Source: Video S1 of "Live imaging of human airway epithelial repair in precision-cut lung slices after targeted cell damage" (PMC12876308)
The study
The authors use a femtosecond laser to destroy about ten neighbouring epithelial cells lining an airway in living human precision-cut lung slices (300–400 µm thick, cut from tumour-free parts of surgically resected lung), then film the tissue over many hours in culture conditions (37 °C, 5 % CO2).

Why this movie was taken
It follows one laser-damaged airway with a mucus stain. The slice is stained with wheat germ agglutinin (WGA) coupled to Alexa Fluor 488, shown in grey/white, which the authors use to see the airway's mucus layer; the stain stayed in the medium during filming. Single panel; each frame is a confocal maximum-intensity projection of ±65 µm around the ablation plane. A title card comes first, then frames from before the laser to 24 h after, with the time printed top right. In this study, images were generally taken every 10–60 min for up to 13 h, and again at 24 h. A red arrow marks the ablation site. Scale bar 50 µm.

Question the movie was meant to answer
Does the WGA signal in and around the airway change after the laser damage and, if so, where and when?

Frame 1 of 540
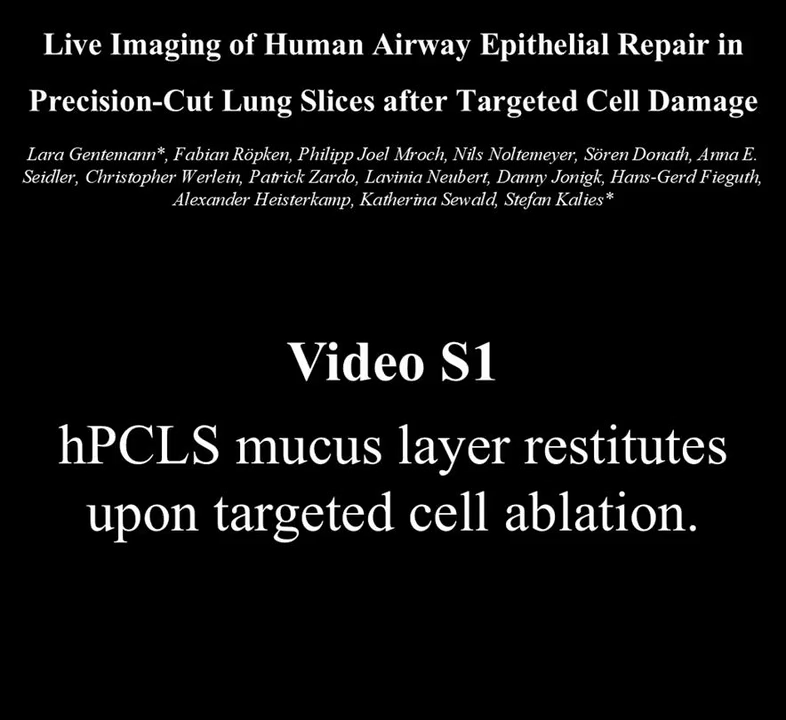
The human airway wall is lined by an epithelium in which ciliated cells beat, goblet and other secretory cells release mucins, and basal cells serve as progenitors on the basement membrane. In intact lungs, secreted mucins (mainly MUC5AC and MUC5B) hydrate into a gel that traps particles and is swept away by cilia, above membrane-tethered mucins on the cell surface. In mouse airway organoids, a laser gap of up to ten cells is partly repaired at 4 h and closed by 24 h; neighbours migrate more after ten-cell ablation, while early proliferation dips slightly (PMC10514509).

Here the laser will kill about ten neighbouring epithelial cells, testing whether the surface coat is lost and rebuilt there. WGA binds sialic acid and N-acetylglucosamine, which are abundant on mucins but also on the glycocalyx, cell membranes and matrix; on living human trachea it labels the cilia themselves (PMC7468155). Because the lectin stays in the medium, it can label freshly secreted mucus, but also surfaces newly exposed by damage, or dying cells; a brighter signal alone would not prove secretion.

No tissue is visible yet: this is the title card, so the airway's starting state is still unknown. Its statement that the mucus layer "restitutes" is the authors' conclusion, to be weighed against the WGA signal before and after ablation.

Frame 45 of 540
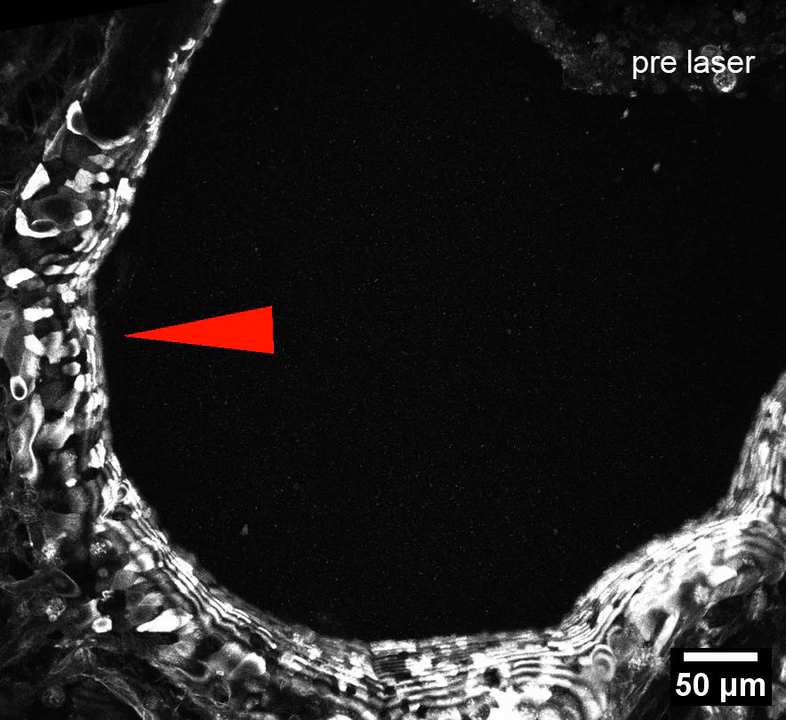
Before injury, the airway holds its glycan-rich surface as an unbroken lining: WGA marks a continuous band along the visible wall, including where the arrow points, with no gap or local bright patch. That is the baseline for judging loss or rebuilding. Most of the lumen is free of signal, so the labelled material on this wall is attached to it; loose mucus may have been washed out during slicing. Opposite the target, though, a weakly labelled, granular mass with rounded cells already juts into the lumen. A companion nuclear-stain film of what appears to be the same airway (Video S2) shows it packed with strongly stained nuclei, so it is more likely a mass of dying or cast-off cells than healthy lining.

The staining is not a pure mucus film. Behind the luminal edge, some individual cells label strongly while neighbours stay dark. The bright ones could be secretory cells with mucin, but lectin enters intact cells poorly, so some may be cells made leaky by slicing. Fainter fibrous label deeper down is probably matrix and cell membranes. The fine parallel stripes probably come from projecting a sloping wall through stepped focal planes, and should not be read as mucus layers or fibres.

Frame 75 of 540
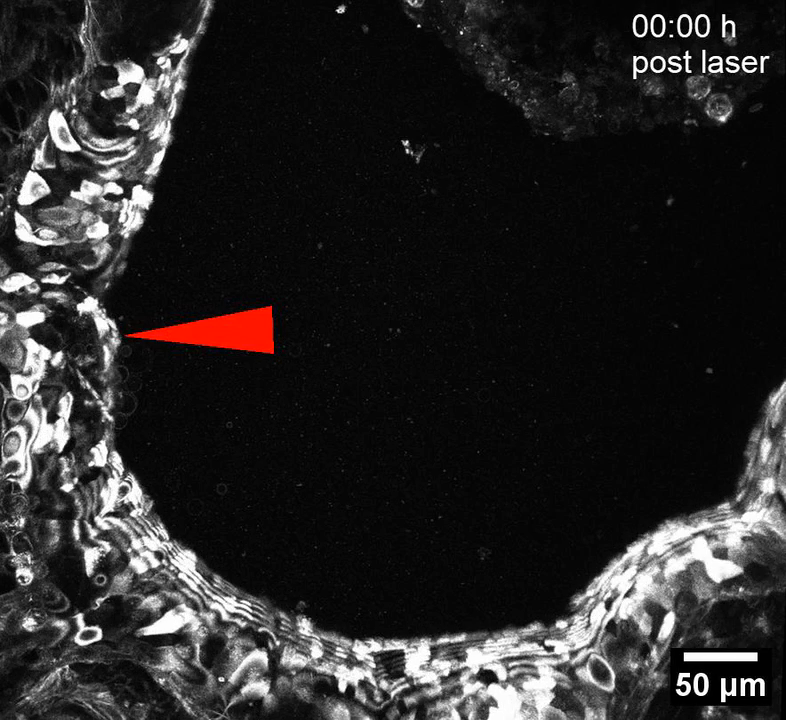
The laser has disrupted the airway lining at the target. Just after ablation, the continuous WGA band beside the arrow is replaced by a thin, broken rim that bulges into the lumen, and much of the wall behind it, where several strongly labelled cells sat before, is now dark. The killed cells have not left, however. In the companion nuclear film (Video S2) a stretch of roughly 120 µm holds a compact layer of very bright nuclei, as expected when dye floods through broken membranes, perhaps with some laser-induced autofluorescence. The pulse therefore seems to kill cells mostly in place, and expanding vapour or cell swelling could have pushed the rim outward. Faint rings about 11 µm across cling to the wound surface. They match a cluster of dim, nucleus-sized bodies in that film, so they are probably rounded or ballooned cells rather than laser bubbles. The lining farther along the wall stays continuous, so the damage is local, and there is no burst of labelled mucus.

The airway's upper wall and the opposite tissue have also shifted, so slice movement or a changed focal plane may explain part of the difference. Several bright cells away from the wound now show a nuclear outline. Because WGA also binds nuclear-pore glycoproteins (PMC5710917), this favours leaky cells over mucin-filled ones for at least some of them.

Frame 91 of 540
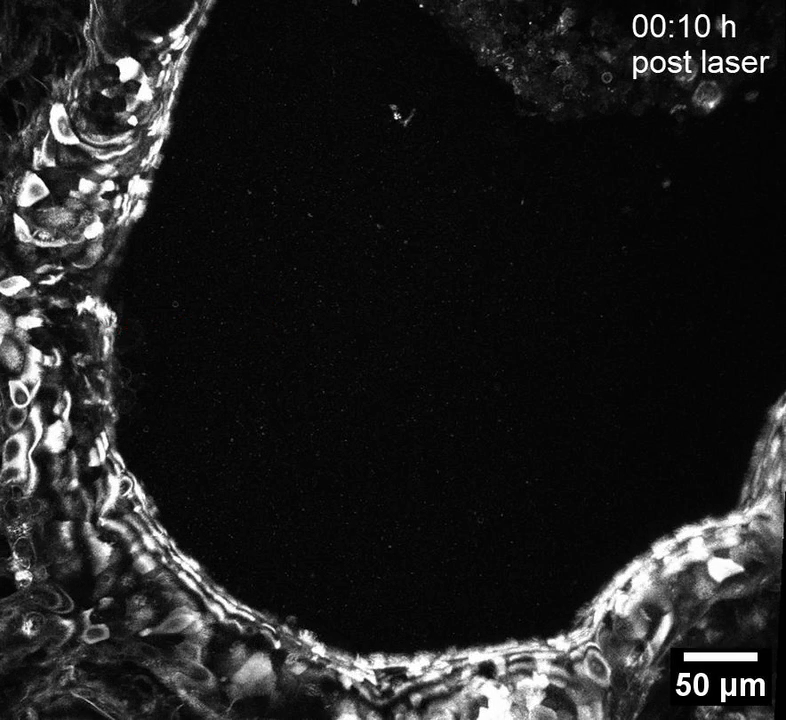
In the first ten minutes the wounded epithelium neither rebuilds its WGA-labelled coat nor releases a visible burst of mucus. The damaged stretch still has only a thin, patchy rim, with mostly dark tissue and a few labelled strands behind it, probably remnants of killed cells or exposed matrix. Its bulge has flattened into a straighter edge, as expected if the initial swelling or pressure relaxed. That is too little to show neighbouring cells spreading across the gap; in other epithelia, cells at this stage are often still sealing membranes and reorganising actin.

The lining elsewhere stays continuous. Its narrower band and fewer stripes, together with the outward shift of the lower wall and the opposite tissue, point to slice movement or focus drift rather than mucus loss. The faint rings by the wound are dimmer but still there in a similar position, which suits rounded cells stuck to the surface and argues against short-lived laser bubbles.

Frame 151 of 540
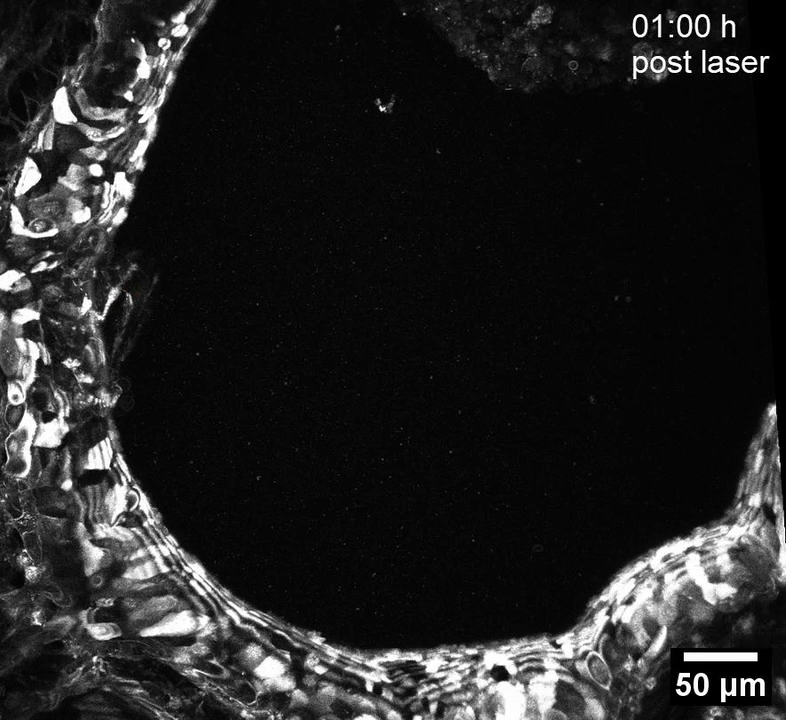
Over the first hour, the injured epithelium frays rather than closes. From about 30 minutes, fine WGA-labelled strands lift off the upper part of the wound into the lumen and become clearer by one hour, while the compact bright rim there breaks up. A small labelled clump also protrudes near the lower wound edge. The killed cells' nuclei stay in the wall in the companion nuclear film (Video S2), and the strands have no nuclear counterpart. They are therefore probably peeled surface coat, membrane or matrix, or tethered mucus, rather than whole dead cells leaving. Slow, local fraying fits detachment better than a secretory burst, though slow mucin release is not excluded, and the wound still lacks a continuous coat or a visible advancing cell sheet.

Faint rings persist beside the lower clump, again where the nuclear film shows dim nuclei, so they are probably rounded cells clinging to the wound.

Away from the wound, the lining stays continuous. More of the cells behind it label, and their outlines change; continuing slice drift probably explains much of this, with some lectin entry into leaky cells also possible.

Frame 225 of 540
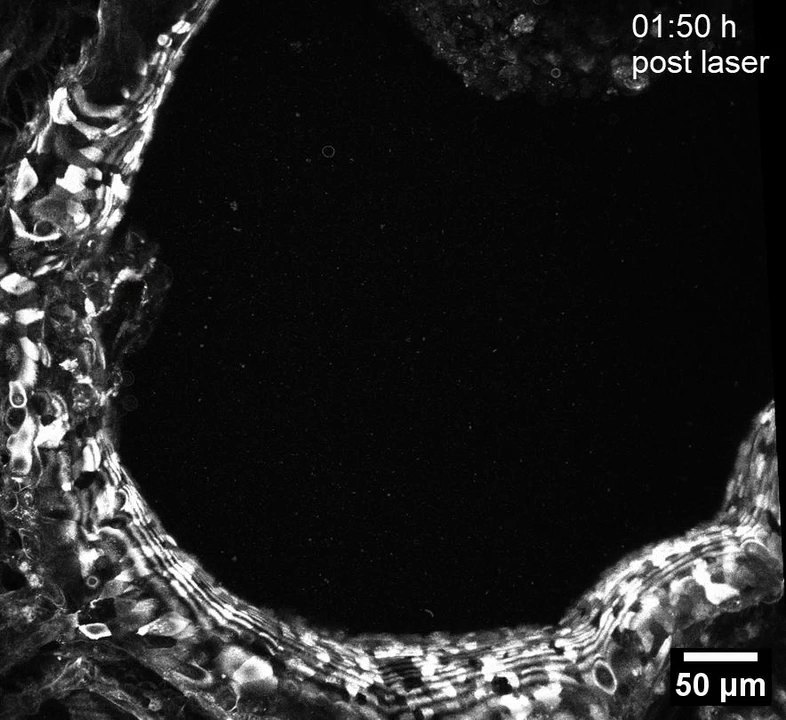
The wounded epithelium keeps loosening its damaged surface without restoring a coat. Near the upper wound edge, the fine strands gradually gather into a loose, WGA-labelled flap that arches into the lumen over a dark space, with a more strongly labelled, beaded strand inside it and faint rings nearby. It stays tethered and reaches only about 9 µm further into the lumen in 50 minutes. The killed nuclei still lie in the wound surface in the companion nuclear film (Video S2), so peeled surface coat, membrane fragments, matrix or tethered mucus fit the flap better than whole dead cells. Its label could rise as lectin reaches newly exposed glycans, or as mucus gathers there.

The continuous band still stops at both wound edges, with no clear narrowing of the gap. Neighbouring cells may be starting to move beneath the damaged surface, but WGA would not readily show that.

Beyond the wound, the band looks broader and more striped, and the lower wall shifts toward the lumen. Because this happens along the whole wall, changing tilt or focus explains it better than new mucus. An isolated ring now floats in the lumen; it could be a shed bleb or cell, but its origin is not visible.

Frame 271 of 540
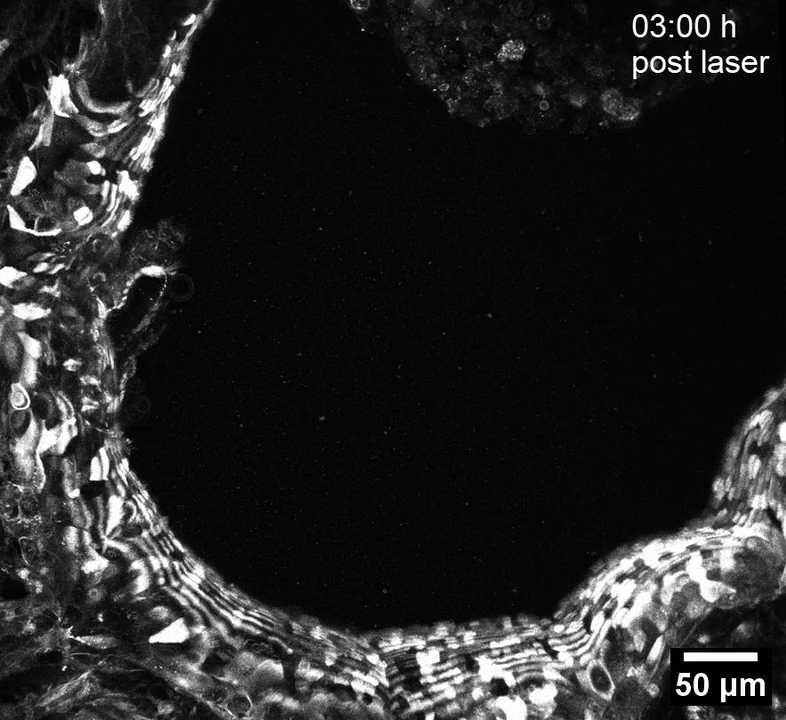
The wounded epithelium is still shedding its damaged surface, and its lower edge may now be starting to reorganise. The tethered flap arches about 14 µm further into the lumen, with a sharper, beaded loop around a dark space and a larger granular tuft above it. No nuclei match the tuft in the companion film (Video S2), although that film samples less depth. It is therefore more likely nucleus-poor material, such as hydrating mucus, lifted cilia and glycocalyx or membrane fragments, than a pile of dead cells. Its gradual, local growth argues against a sudden burst but not against slow mucin release.

Below the flap, the dark break beside the intact lining fills with faint strands by three hours, giving the wound a more continuous edge with a small fringe. Neighbouring cells could be spreading there, but exposed matrix moving into the projection would look similar, and no full-strength WGA band has returned.

The opposite tissue and parts of the wall move toward the lumen while individual deep cells brighten or fade. Focus drift through a tapering airway is likely; slight smooth-muscle narrowing remains possible.

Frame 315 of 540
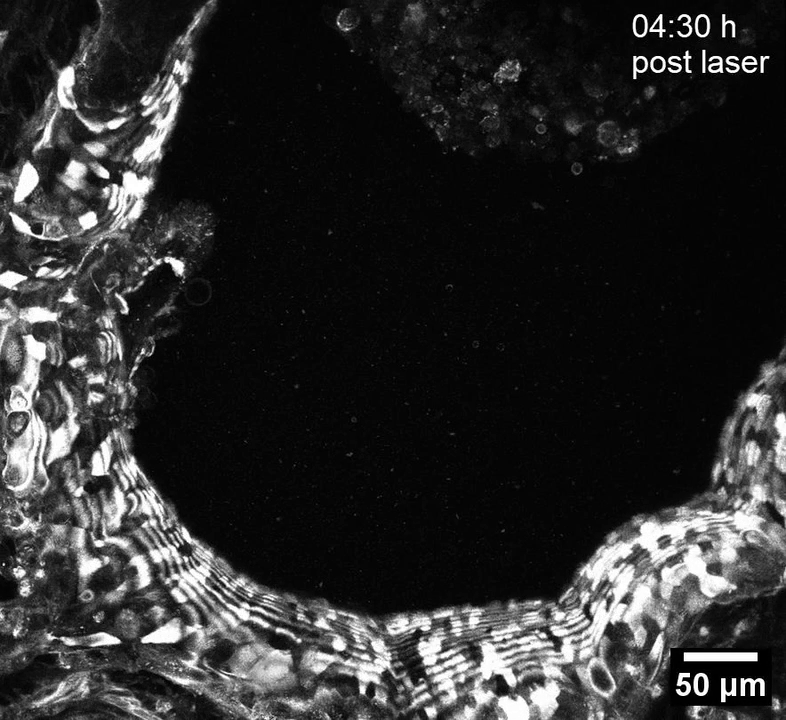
The wounded epithelium's flap keeps growing into the lumen, while the wound bed behind it gains labelled structure. The granular tuft reaches about 17 µm further by 4.5 hours, more than the wall's own shift explains, and the beaded loop beneath it opens into a short bright strand and loose threads. Lifted surface material unravelling from an anchored base would do this, and so would a tethered mucus gel that swells or is slowly added to; WGA does not separate them.

Behind the flap, short striped patches appear by 3.5 hours and strengthen by 4.5 hours. Neighbouring cells may be covering the bed, but similar stripes come from projecting sloping tissue, and drift continues; no full-strength band crosses the gap. The lower edge remains faint and granular, so my earlier hint of reorganisation there is not strengthened.

A ragged labelled fragment sits on the intact lining at 3.5 hours and is gone by 4, suggesting passing debris or mucus cleared by cilia or medium flow. The ring beside the flap persists for over an hour, which favours a membrane bleb or vesicle.

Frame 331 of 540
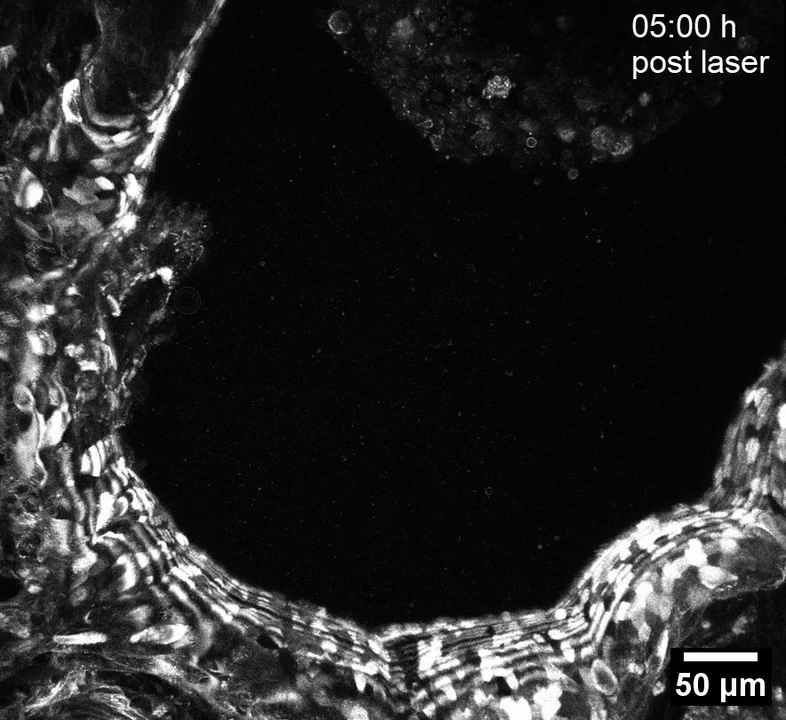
The wounded epithelium stays open over this half hour, and its damaged surface stops visibly extending. The tuft, the bright end of the beaded loop and the faint ring all shift outward roughly with the neighbouring wall, so the flap is probably still anchored. Loose strands now outline the lumen side of its dark space again, consistent with a collapsing or folding remnant. The ring's shared movement favours a vesicle attached to, or trapped by, this debris.

Behind the flap, the striped patches become less distinct instead of joining into a lining, which weakens my suggestion that they might be cells covering the bed. At the lower edge, a strongly labelled cell looks broader and more striped, but it was already there and the intact band does not advance past it. Label also rearranges in deep tissue and along the upper wall, so drift through focus explains these changes better than migration or secretion. Repair beneath the debris remains possible, but WGA shows no restored surface coat.

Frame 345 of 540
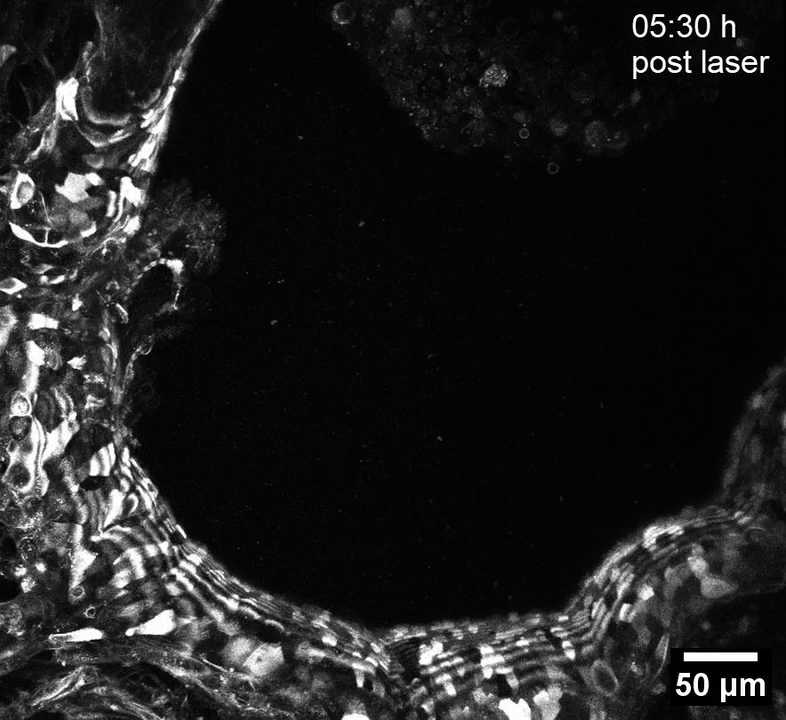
The wound is still open, and its remnant flap changes shape without being replaced by a coat. The tuft reaches roughly 10 µm further into the lumen, partly because the neighbouring wall shifts the same way. Beneath it, the beaded strand now hooks around a rounder dark space, as a tethered remnant might when it folds or lifts. This weakens my earlier suggestion that the flap had stopped extending.

Along the wound bed below the flap, a thin labelled edge looks more continuous. Spreading cells could produce this, but so could matrix coming into focus, and the intact band has not clearly advanced.

The far wall and opposite tissue dim together, while cells behind the wound sharpen and new outlines appear. Many far-wall cells keep their shapes and positions as they fade, so the slice has probably tilted or drifted through focus; loss of mucus would not dim deep cells too. Brightness differences between these regions therefore cannot measure secretion here.

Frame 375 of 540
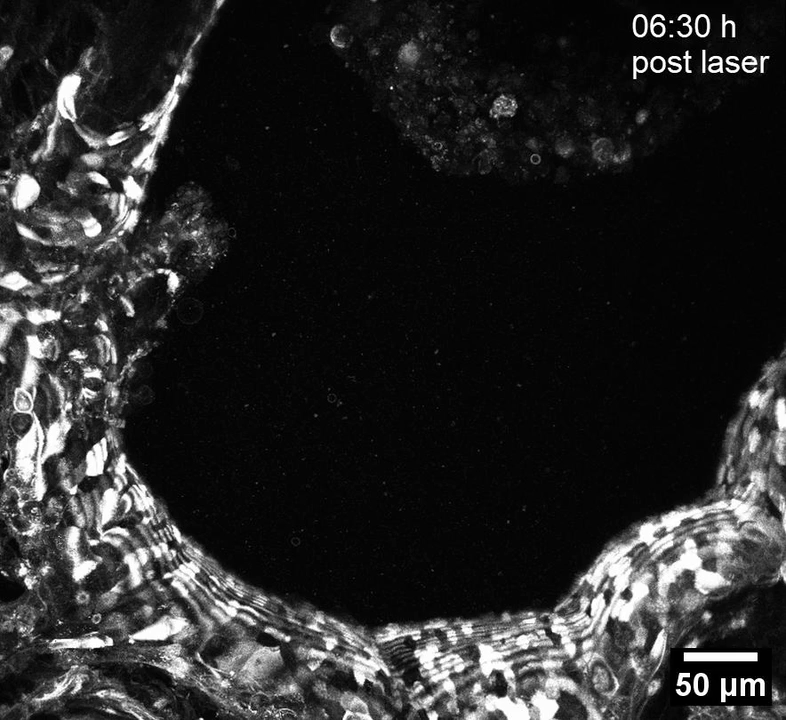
The wound still has no restored coat, and its remnant flap keeps remodelling. By 6.5 hours the tuft is narrower and more compact, and the beaded strand beneath it no longer hooks around a large round space but ends in a short bright stub above granular threads. A tethered, nucleus-poor remnant that folds and unravels would look like this, as would a mucus strand changing shape. The faint ring roughly 17 µm across, about the size of a swollen cell, still sits beside it, dimmer at 5.5 hours but present since about 2.5 hours; it is probably a long-lived bleb or the ghost of a dying cell, held by the flap.

In the bed behind the flap, more rounded profiles appear, but they form no sheet, and the thin edge below looks broken again, weakening my hint of continuity.

The far wall and the opposite tissue, dim until 6 hours, brighten together by 6.5. The same cells regain signal in place, which supports focus or optical recovery over mucus secretion spreading from the wound. More specks and small rings also appear in the lumen, perhaps only better resolved.

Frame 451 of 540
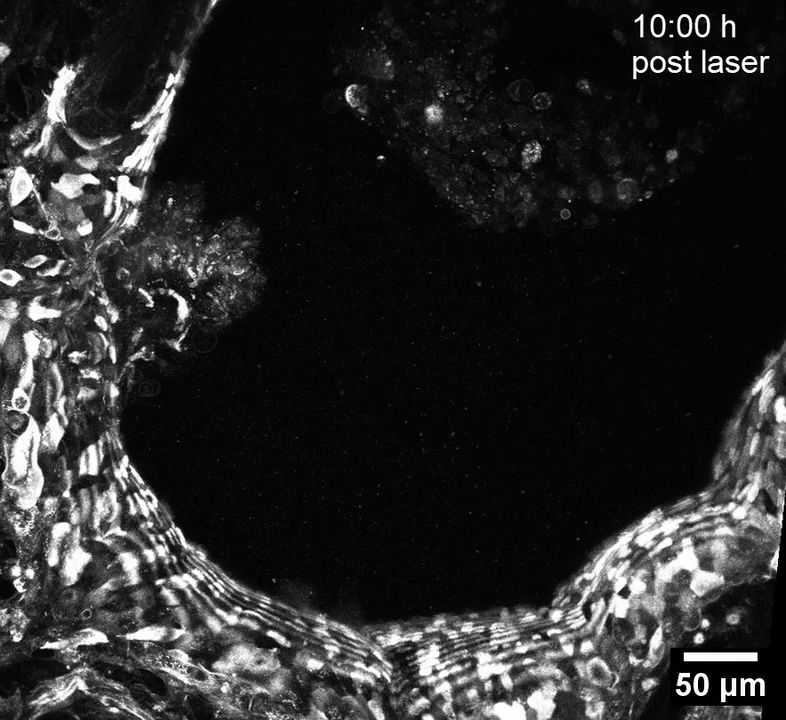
The wounded epithelium may be starting to reline its bed beneath the dead surface. By 9 to 10 hours, elongated WGA-labelled profiles and thin strands line up behind the flap, turning inward from the upper wall and running toward the lower edge, where the intact band now tapers into a smoother margin. The companion nuclear film (Video S2) fits this near the upper edge: the killed cells there have hinged off as a clump, and dim nuclei like those of uninjured cells lie beneath it. Lower down, the killed nuclei still sit on the bed. Exposed matrix coming into focus remains possible for the WGA line, which is still thinner and dimmer than an intact coat.

The tuft reaches about 20 µm further into the lumen than at 6.5 hours, mostly before 8 hours, and then broadens downward while the adjoining wall barely moves, so it is really expanding. No nuclei match it, which makes swelling or accumulating mucus with membrane fragments at least as likely as cell debris; repair below may also push it out.

Elsewhere the band shows no clear gain or loss. The opposite tissue advances into the lumen without matching movement of the lower wall, favouring local tissue shift or tilt over whole-airway narrowing.

